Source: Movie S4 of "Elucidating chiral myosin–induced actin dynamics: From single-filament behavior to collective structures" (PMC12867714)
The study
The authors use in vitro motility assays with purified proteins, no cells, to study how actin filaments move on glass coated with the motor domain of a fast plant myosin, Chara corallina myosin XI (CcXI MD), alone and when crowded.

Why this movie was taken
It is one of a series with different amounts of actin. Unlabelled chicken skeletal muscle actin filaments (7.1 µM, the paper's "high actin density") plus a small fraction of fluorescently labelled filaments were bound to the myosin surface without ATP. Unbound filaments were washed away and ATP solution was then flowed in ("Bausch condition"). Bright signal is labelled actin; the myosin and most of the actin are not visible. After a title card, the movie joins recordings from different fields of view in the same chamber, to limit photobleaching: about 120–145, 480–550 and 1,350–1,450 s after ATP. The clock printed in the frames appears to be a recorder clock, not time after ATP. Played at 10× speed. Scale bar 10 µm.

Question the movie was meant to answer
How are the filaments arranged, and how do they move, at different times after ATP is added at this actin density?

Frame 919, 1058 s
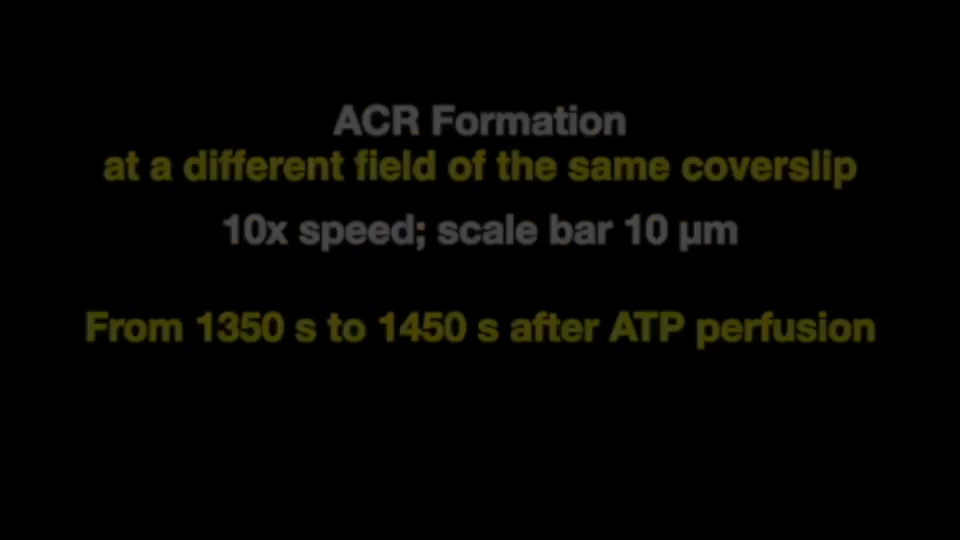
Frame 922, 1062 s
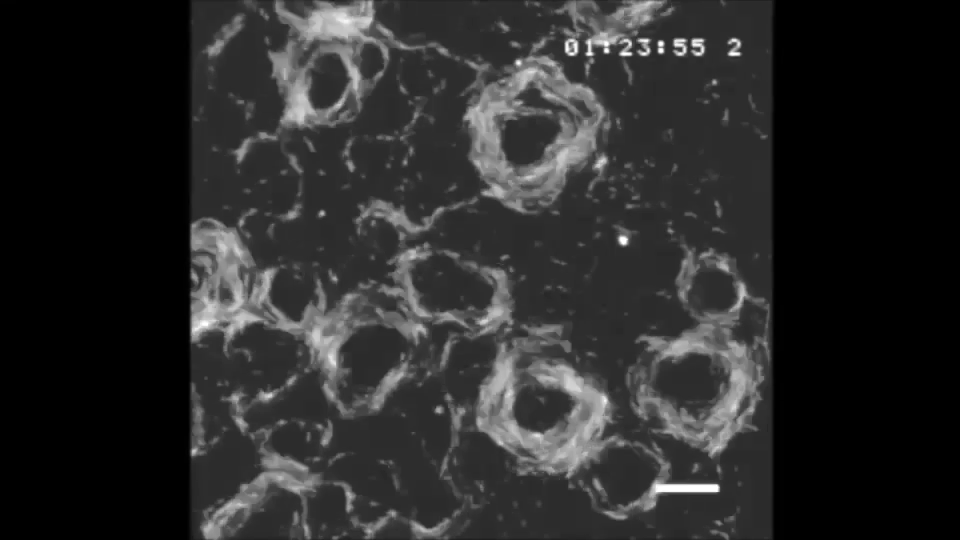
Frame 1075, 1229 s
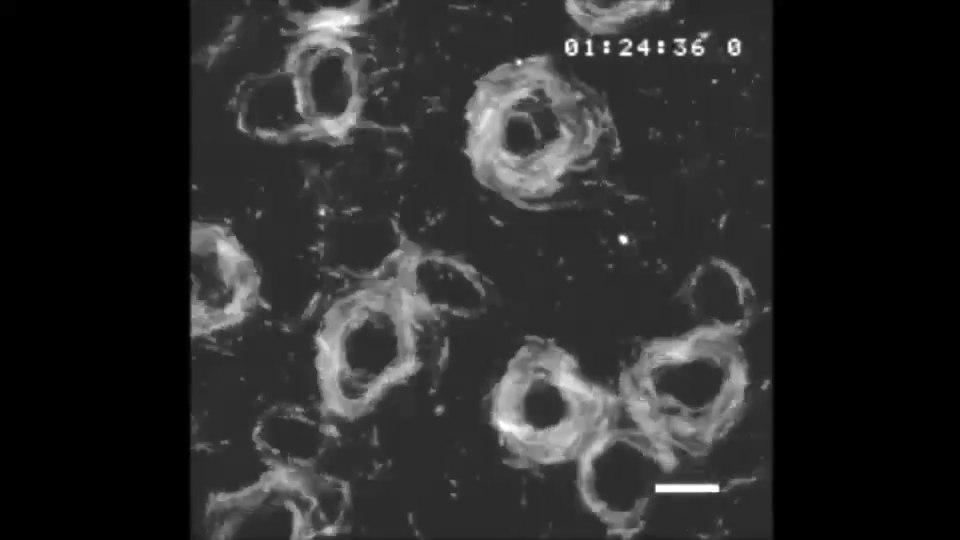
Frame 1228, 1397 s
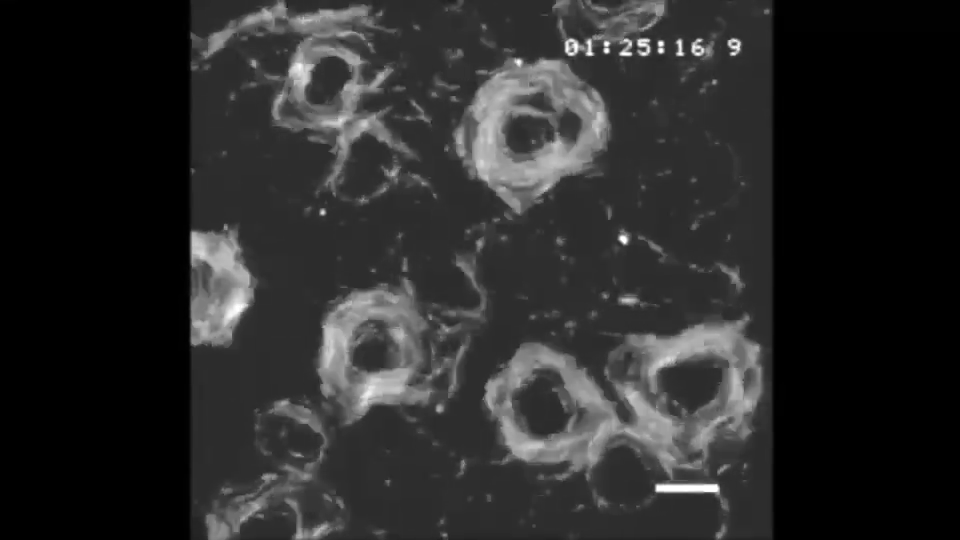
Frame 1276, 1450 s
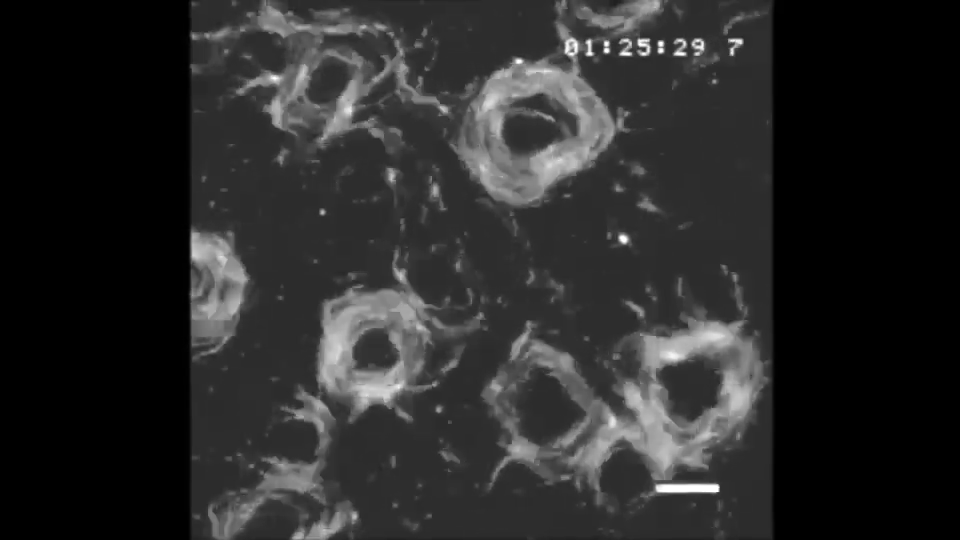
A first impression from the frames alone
Rings fill and drain at their inner edge while the outer border stays nearly fixed. Seen: as the central ring gains actin, its hole narrows to about 7 µm while its outer width looks roughly constant. As the left ring of the lower pair fades, its hole widens from about 9 to 11.5 µm and its outer border hardly moves. Gain and loss thus mirror each other at the inner edge. Inference: the outer diameter may be the selected length and the hole may only report how much actin is present. This is opposite to the notes' first idea that turning fixes the hole and captured actin thickens the wall outward.

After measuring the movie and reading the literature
Two actin rings change inside; others do not
Two of four large rotating actin rings in this movie really fill or empty mainly from the inside while their outer edge moves only 1–2 µm, but a third grows on its outside, none of four growing rings in another movie closes its hole, and so a fixed outer size is not the general rule.

Tests against the idea first: a fixed outer size fails in other rings. Tests that could not settle the cause: optical flow at the ring contact was inconclusive, and there is no second recording at this actin amount.

On Chara myosin XI, crowded actin gathers into rotating rings. The first reader saw two rings whose hole changed while the outer border stayed put. This is real in those two, of four large rings in the field. The central ring's label rose from 14.4 to 24 units; its hole fell from 11.7 to about 8 µm with the outside near 19.3 µm. The left ring of the lower pair lost over half its label; its hole opened from 7.7 to 11.6 µm while the outside went from 18.9 to 20.3 µm. About 80% of each net change lay within 7 µm of the centre, and dimming a full ring by half moves the measured hole by at most 1 µm. But the left ring's hole first shrank together with its outer edge at constant label, and the central ring also gathered loose strands.

The interpretation fails as a general rule. The right ring of the lower pair gained label only outside; the upper right ring is mixed. In Movie S7 none of four strongly growing rings closed its hole; two clearly grew outward and two widened at both edges. Within movies, the outer diameter of 27 rings varies three times as much as the hole (SD 2.42 against 0.80 µm), and thicker walls do not go with smaller holes (r = 0.47, interval 0.01–0.92; -0.04 when pooled), where a fixed outer edge demands a strong negative value.

Some evidence runs the other way. Over time, the wall brightens as the hole narrows in 6 of 8 rings of this movie, three of them thin and poorly tracked, but not in S7. Inner-edge filling could be favoured at this density. Nor is the hole simply the circle of single filaments: their mean curvature of 18 deg/µm implies about 6.4 µm, against a mean hole of 9.9 µm.

As the left ring emptied, its neighbour gained 86–88% as much label. Transfer is tempting but unproven: flux was not distinguishable from zero, the neighbour had been gaining earlier without any loss by the left ring, and there is one pair.

The paper gives static sizes and says nascent rings expand in diameter and width; Fig. S4 shows one still of this field. Chiral FtsZ rings, the nearest other system opened, widen with density. What remains new is small: inner-edge change in two rings, cause unknown.

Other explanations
1. Outer diameter is selected, hole reports amount (first reader): for, B and C, and the S4 brightness trend (6 of 8). Against, D, S7 (0 of 4), within-movie width–hole correlation not negative, C's early contraction at constant label. About 10% as a general rule; about 25% for a density-specific version in S4, untested in a second 7.1 µM recording.
2. Threshold or brightness artefact: against, dimming test, relative thresholds, hole area. About 3% for B and C.
3. Bleaching or focus loss: against, field total steady and D and B brighten while C fades. About 3%.
4. Neighbours hold the outer border of B and C: both touch neighbours, but so does D, which grew outward. Untested; about 35% as contributor.
5. Rounding up and gathering of loose strands: visible for B, about 60% as contributor there; cannot explain C.

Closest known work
Nearest: PMC12867714 (source, opened): same rings; gives static sizes and growth in diameter and width. Left as new: time courses showing 2 of 4 large S4 rings changing mainly at the inner edge, and that this does not generalise.
PMC10709145 (opened, keyword passages): chiral FtsZ rings; outer diameter rises with filament density in experiment and simulation. Same: chiral self-propelled filaments forming rings; differs: treadmilling protein, ~1 µm rings, surface density rather than content of one ring.
PMC5979038 (opened, keyword passages): FtsZ rings of about 1 µm, similar at matched surface density; passages read do not separate inner and outer edges.
Seven searches, titles and abstracts only, found no paper following inner and outer radii of motor-driven actin rings.

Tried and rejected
All-angle profiles, contaminated by neighbours; repeated with clean sectors. Label percentiles: 95% edge of B falls because of stray strands and C's moves more than its half-maximum edge (smoothed range 3.2 µm). Optical flow across the C–D contact: inconclusive. Three thin S4 rings ((705,280), (640,480), (435,285)) set aside as unreliable; the hole was lost in two. Count "outer edge moves more in 10 of 12 rings with changed label" not used as main evidence: it includes those three and differences within noise. S15 too small to measure. No single-filament tracking.

